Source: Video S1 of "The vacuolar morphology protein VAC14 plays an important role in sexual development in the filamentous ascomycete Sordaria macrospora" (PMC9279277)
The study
The authors partially delete the gene for SmVAC14, the predicted scaffold of the Fab1/PIKfyve complex that controls the lipid PtdIns(3,5)P2, and compare the mutant with wild type in growth, development and the look of living hyphae.

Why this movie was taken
It is the wild-type half of a pair; Video S2 shows the ∆vac14 mutant. No genotype is printed in the frames, so wild type is inferred from file order; the strain table lists this label in a fus1-1 spore-colour strain rather than plain wild type. Nuclei carry histone 2B fused to tdTomato (red), overlaid on a grey transmitted-light image (differential interference contrast, according to the paper). Single panel. The strain had grown for 24 h at 27 °C on BMM medium with agarose. Frames were recorded every 5 s; no clock is printed. The methods mention 20 min recordings, but this file has only about 43 frames. Scale bar 20 µm.

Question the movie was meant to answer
How are nuclei distributed in a growing hyphal tip, and how does this change as the hypha grows?

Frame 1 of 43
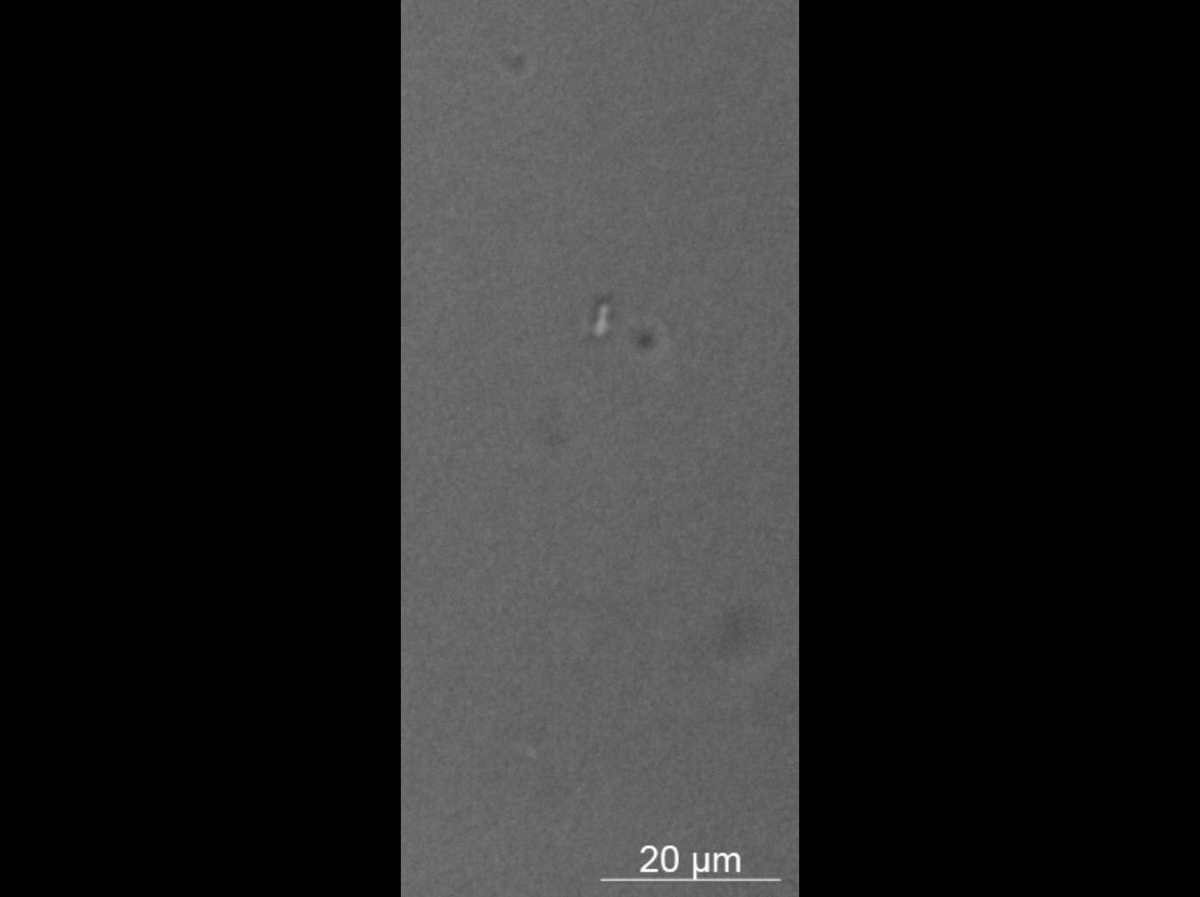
The organism is *Sordaria macrospora*, a filamentous fungus that explores its medium with hyphae, tubular cells that lengthen only at the tip. In related ascomycetes, secretory vesicles carried along the cytoskeleton gather at the apex in a Spitzenkörper and deliver membrane and wall-building enzymes, while turgor pushes the soft new wall outward. Pores in the septa let cytoplasm flow forward, so many nuclei share one hypha; bulk flow and microtubule motors together move and space them, usually leaving the extreme apex free of nuclei. Histone H2B-tdTomato marks chromatin here, so each nucleus can be followed as the tip advances. The presumed wild type sets the reference for the mutant lacking VAC14, the predicted scaffold of the complex controlling PtdIns(3,5)P2, a lipid that in yeast regulates vacuole size and membrane traffic. Whether its loss disturbs nuclear order is what the pair can test.

At this moment no hypha occupies the field: there are no paired walls, no cytoplasm and no H2B-tdTomato signal, only medium with a few specks, probably debris. This is uncolonised ground, presumably chosen ahead of an approaching tip, so nothing can yet be said about growth rate or nuclear distribution.

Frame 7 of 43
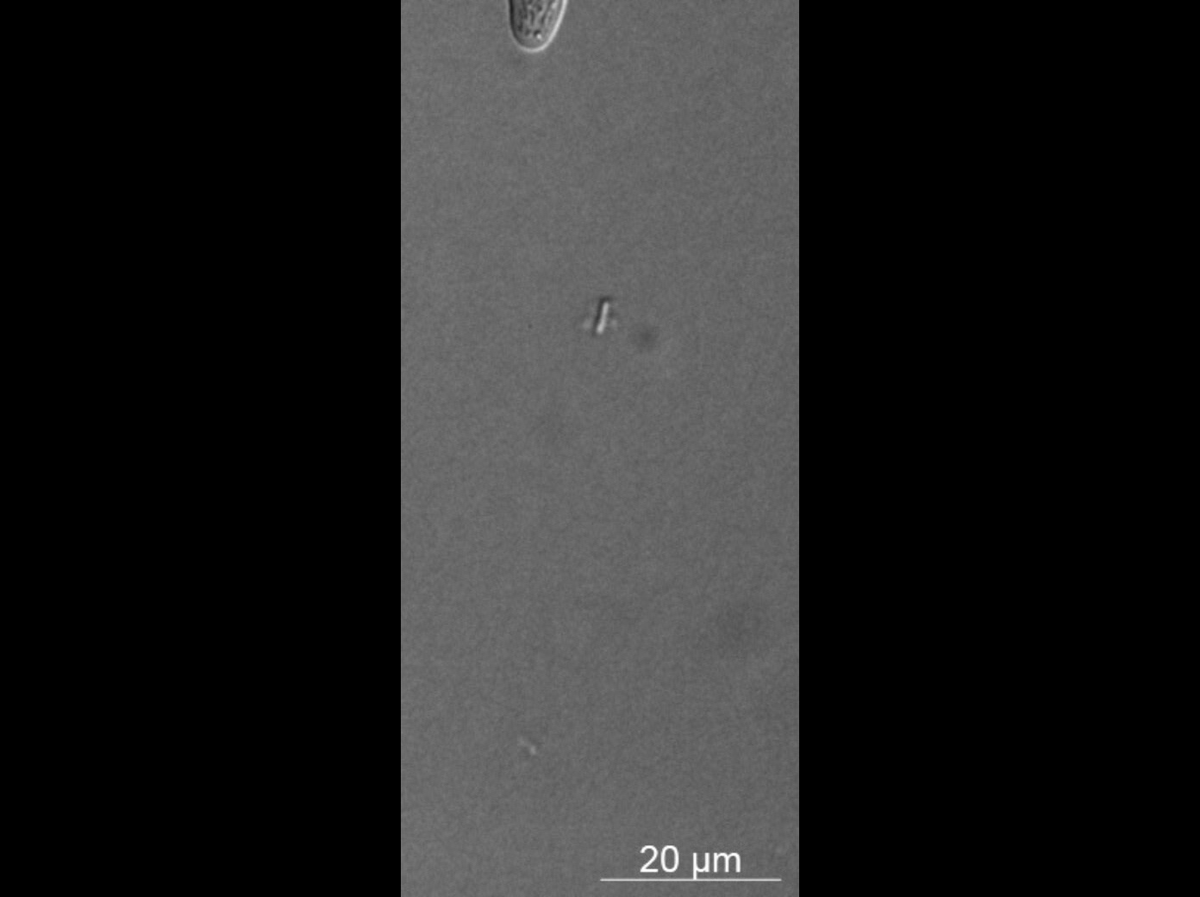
A growing hypha has now reached this ground and is extending straight into it by tip growth. The rounded apex first shows at frame 5, and by frame 7 about 5.5 µm of hypha is in view, roughly 6 µm wide. Focus is steady over these last three frames, so the advance of about 2.5 to 3 µm per 5 s (near 0.5 µm/s, or 30 µm/min) is real elongation. Such a pace needs continuous delivery of membrane and wall material to the apex, probably by vesicles supplied from far behind, with turgor stretching the still-soft dome.

The cytoplasm is packed with granules to within a micrometre or two of the dome, probably mitochondria, small vacuoles and other organelles, though transmitted light cannot identify them; no Spitzenkörper is resolved. No H2B-tdTomato signal is present, so nuclei are absent from at least these first micrometres, fitting the nucleus-free apex of related fungi. How far back it extends is still unknown.

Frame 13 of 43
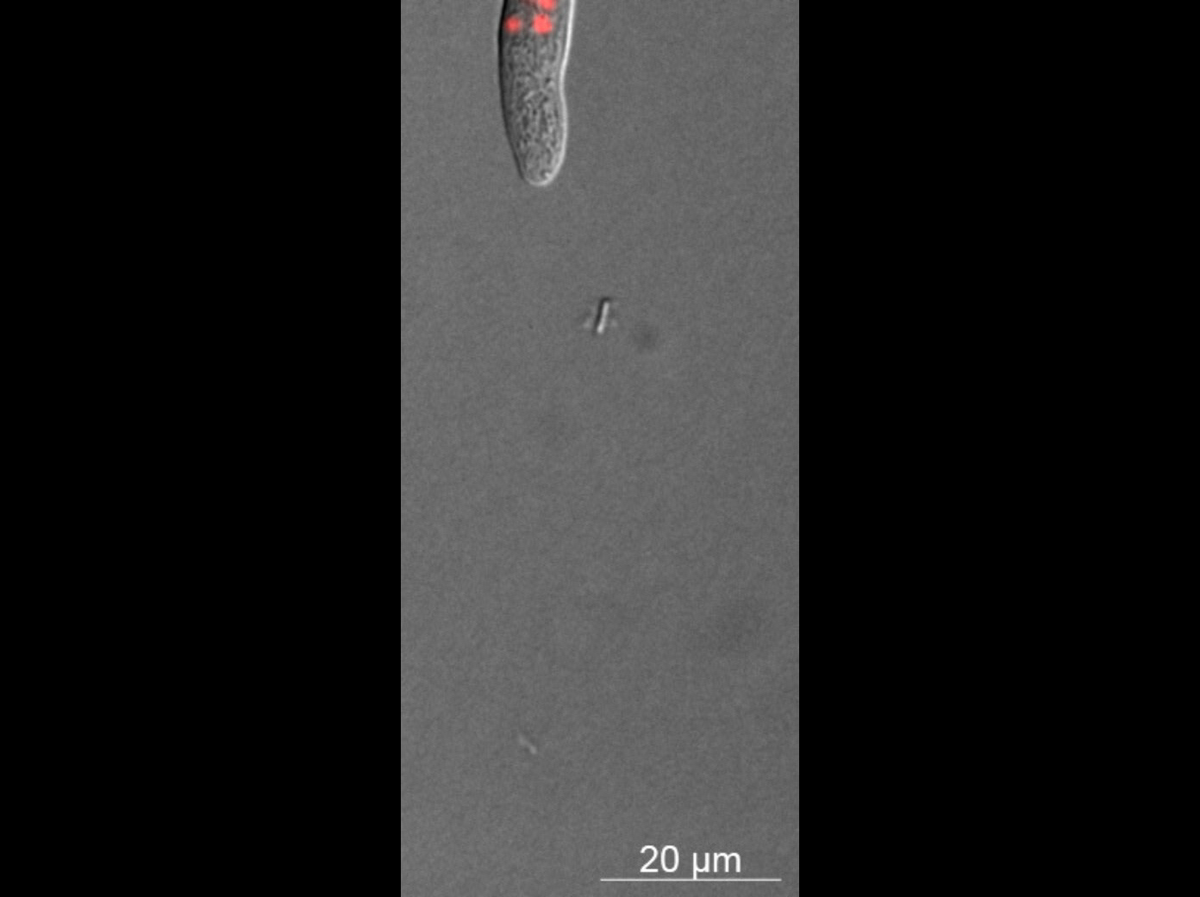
The first nuclei have now come into view, following the tip at a distance: at least three H2B-tdTomato bodies lie close together, the leading ones about 17 µm behind the apex, with none ahead of them. The earlier view thus sampled only part of a long nucleus-free zone. Between frames 12 and 13 these nuclei advanced roughly 2 to 2.5 µm while the tip gained about 3 µm, so they nearly kept pace. Forward cytoplasmic flow could carry them, with microtubule motors adjusting their position, but one interval cannot separate the two.

The apex extended another 15 µm in 30 s, holding 0.5 µm/s, and the tube reaches nearly 8 µm wide behind the taper. Organelles still fill the nucleus-free zone, so nuclei are specifically held back. From about frame 10 the new tip veered slightly, leaving a shallow indentation along one flank, probably because vesicle delivery shifted off-axis. A refractile granule also stayed just behind the dome in frames 10 to 12; its identity is unknown.

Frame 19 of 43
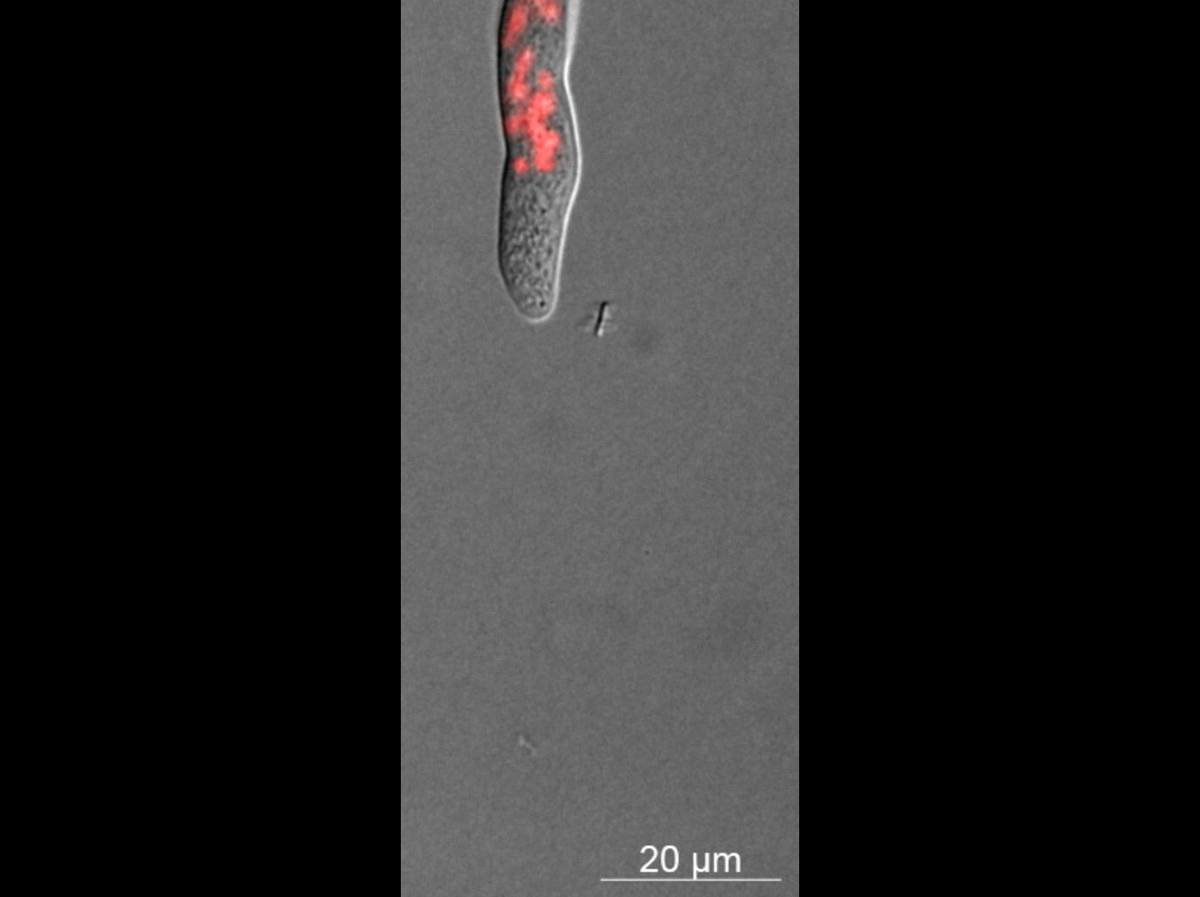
The hypha is carrying its nuclei forward as fast as it builds new tube. The leading H2B-tdTomato nuclei stay about 16 to 17 µm behind the apex while both advance roughly 15 µm in 30 s, so the nucleus-free zone keeps its length and moves with the tip. The kinks in the flanks stay put, showing that the wall behind the dome is already set, and the nuclei slide past them.

The small leading nucleus and its neighbours largely keep their order, as expected if cytoplasm streams forward as a body. Microtubule motors may still hold the front back, since simple flow does not explain why organelles enter the zone and nuclei do not.

Behind this front the nuclei form a crowded group about 13 µm long, with more following, some of them elongated.

A second indentation on the opposite flank shows growth swinging back, probably as vesicle delivery shifts. The granule still rides just behind the dome at the tip's own pace, so it is not anchored to the set wall. In Sordaria and Neurospora, Woronin bodies are typically dispersed along the cell cortex and held there (PMC2690989), so that identity is possible but not favoured.

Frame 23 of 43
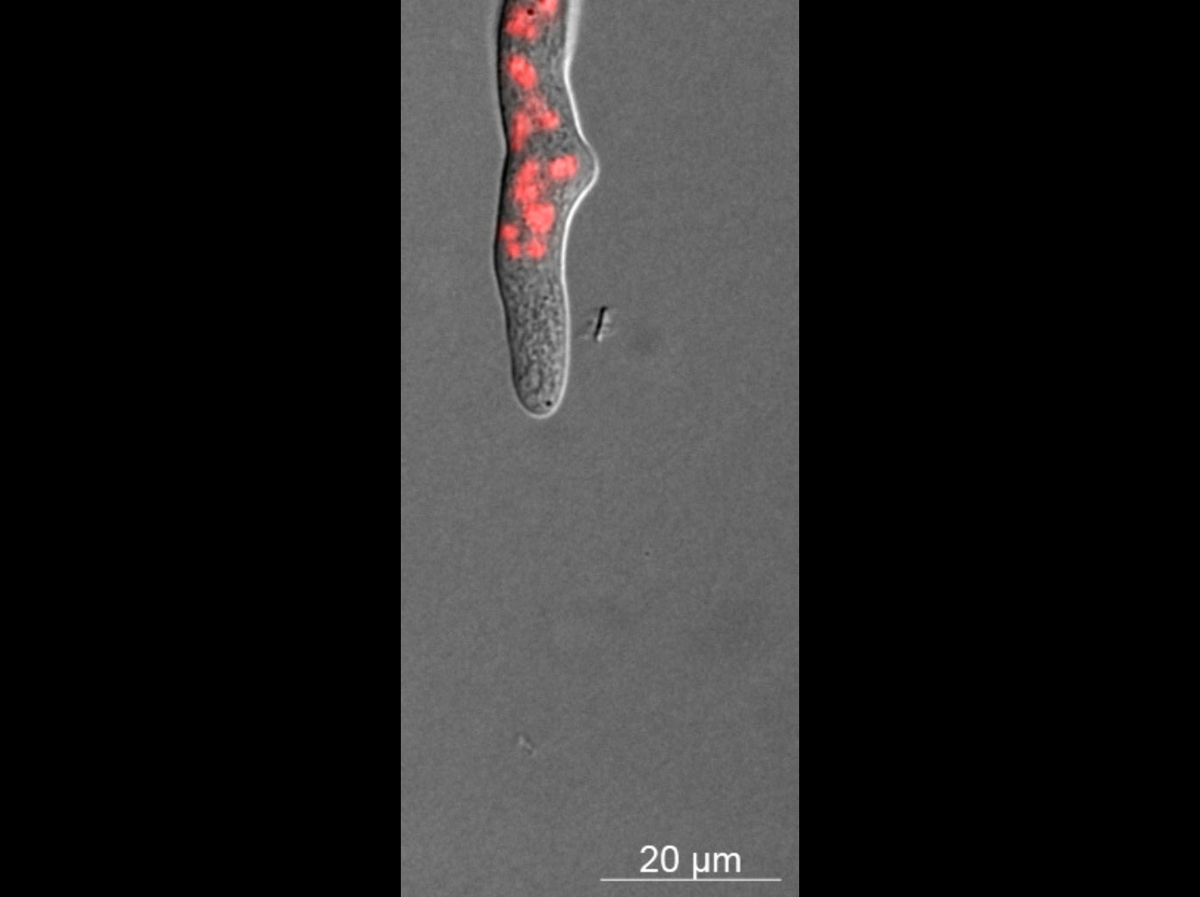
The hypha is starting a lateral branch while its main apex keeps growing. On the convex flank of the second bend, about 18 µm behind the apex at the start, the wall swells from frame 20 and by frame 23 stands some 2 µm farther out. That is about 0.1 µm/s, against roughly 0.54 µm/s at the main tip, which does not slow. My earlier statement that the wall behind the dome is set needs amending: this patch yields again. Probably a second polarity site has formed, where vesicles deliver wall-loosening and wall-building enzymes and turgor pushes outward.

Most nuclei pass the site, and the nucleus-free zone remains about 16 to 18 µm long. One nucleus, however, lags and turns sideways into the base of the bulge during frames 21 to 23. Local flow or motor pulling on microtubules could steer it there. The front cluster has also loosened, with a nucleus-poor gap opening behind it. The granule still follows the main dome.

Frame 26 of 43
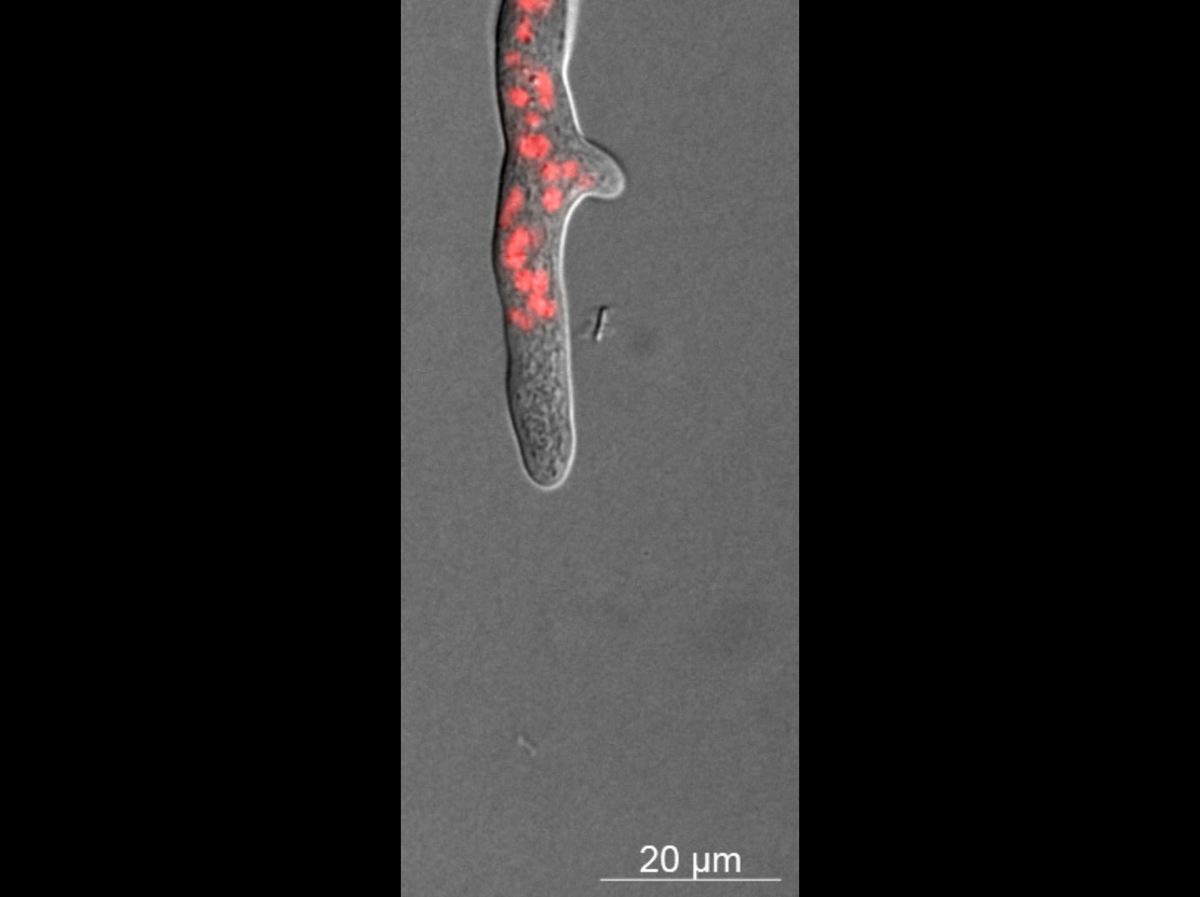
The lateral bulge has become a true branch, a second tip growing beside the main apex. Its dome advanced nearly 4 µm over these 15 s, about 0.25 µm/s, roughly twice its earlier pace. It has also narrowed, with a distinct neck, and curves toward the direction of main growth. Wall expansion is probably now focused on a small cap, as vesicle delivery settles there. The main tip still advances at 0.54 µm/s, so the branch costs it no measurable speed.

Nuclei now divide between two routes. Along the opposite wall they keep streaming forward, and the nucleus-free zone holds at about 18 µm. At the branch base several slow and gather. The lagging nucleus shows a thin extension toward the branch in frame 25; by frame 26 a small, faint H2B-tdTomato body lies in the neck, about 4 µm behind the new dome. This could be a nucleus squeezing or being pulled in, perhaps previously overlapped by its neighbour; division cannot be inferred. The branch dome itself remains nucleus-free.

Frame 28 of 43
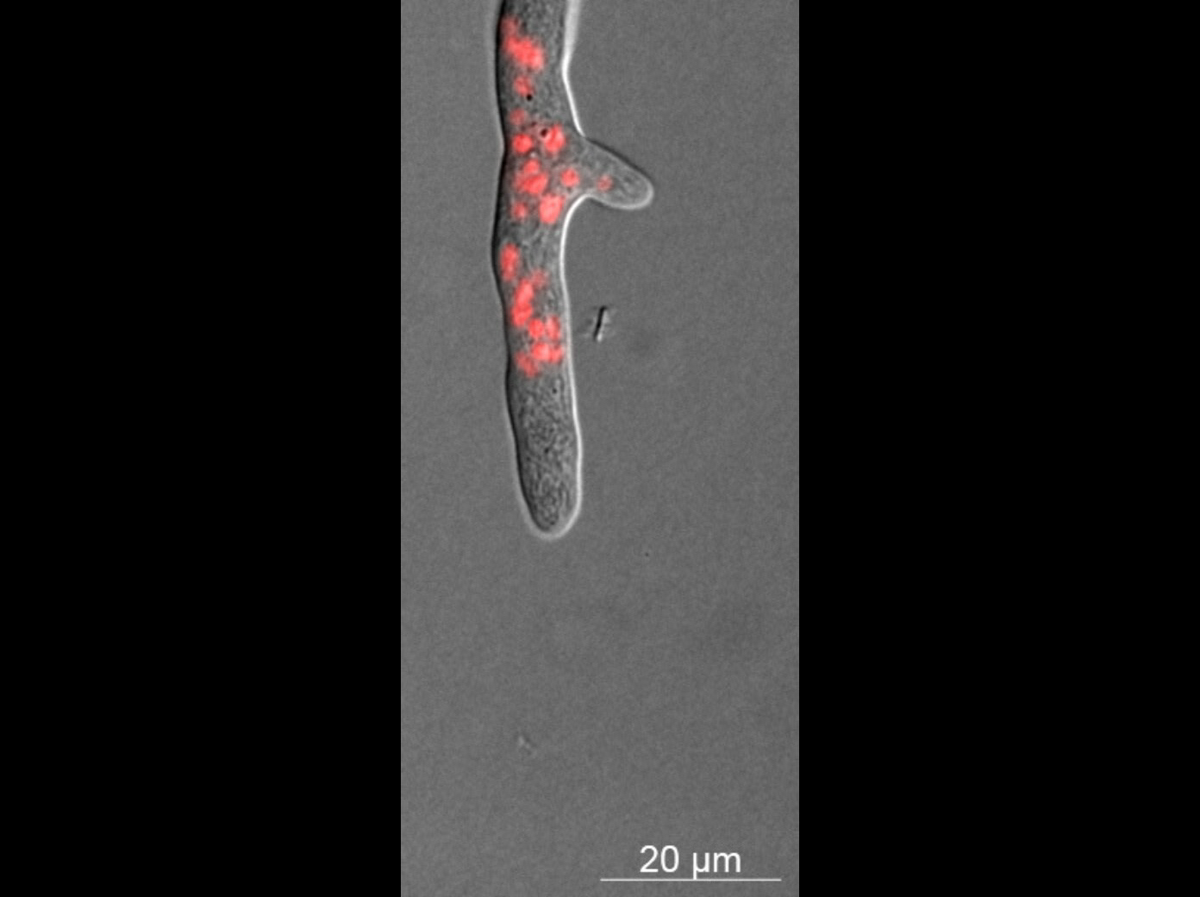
The branch is becoming a working hypha that is taking up its own nuclear material. Its dome gained about 3.4 µm in these 10 s, or 0.34 µm/s, up from 0.25, while the main apex still runs at about 0.55 µm/s. The branch is roughly two-thirds as wide as its parent, so it needs perhaps a quarter to a third of the cytoplasm that the main tip fills. Since the parent does not slow, total supply from behind has probably risen rather than merely being shared out.

The faint H2B-tdTomato body persists and moves about 2 µm farther out, supporting entry of a nucleus. It trails its tip, so the branch's nucleus-free zone grows from about 4.4 to 5.4 µm. Slower flow through the wider neck could explain this, as could motor-based restraint.

A second nucleus stalls at the branch mouth, and several behind it crowd together. The front cluster moves on, still about 18 µm behind the main apex, and leaves a nucleus-poor gap of roughly 3 µm. The junction thus seems to hold back nuclei, perhaps through flow diverging there or microtubules reaching into the branch.

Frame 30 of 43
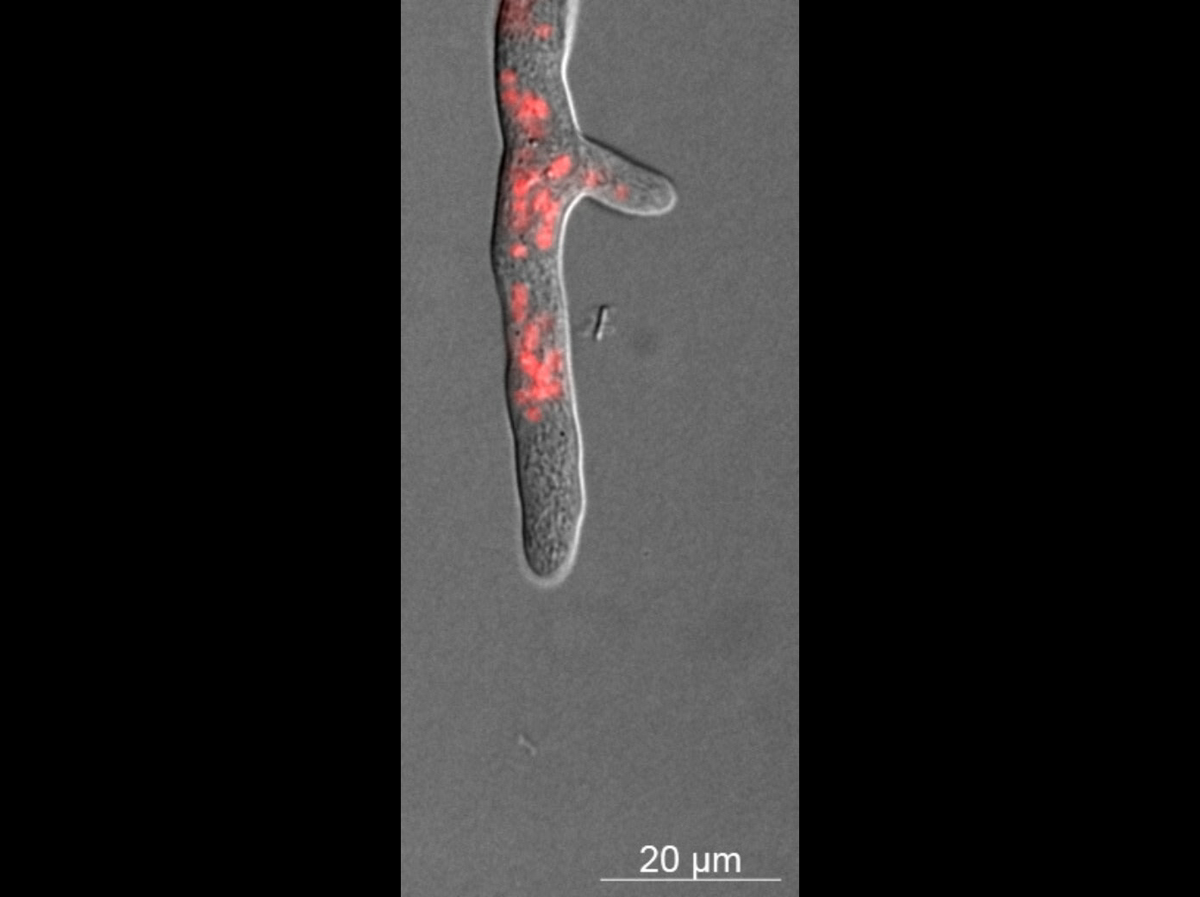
The branch is now drawing in a second nucleus. The H2B-tdTomato body I described as stalled at its mouth had only paused: it moves about 2.5 µm into the neck, faster in the second 5 s, following the first, which advances about 2 µm. Their single-file order in a narrow tube suits cytoplasmic flow toward the new tip, though motor pulling could add to it. Both look dim, perhaps because they are small or out of focus.

The branch tip gains about 2.7 µm in 10 s, so its acceleration has not continued. It still outruns its nuclei, and its nucleus-free zone reaches about 6 µm.

At the junction, larger nuclei elongate and resume moving down the main hypha at roughly 0.3 µm/s, while those upstream arrive at about 0.6 µm/s and catch up. This crowding suggests that flow divides here or that nuclei are briefly tethered. The main apex continues near 0.5 µm/s with its nuclear front still 17 to 18 µm behind, so feeding the branch has not disturbed it.

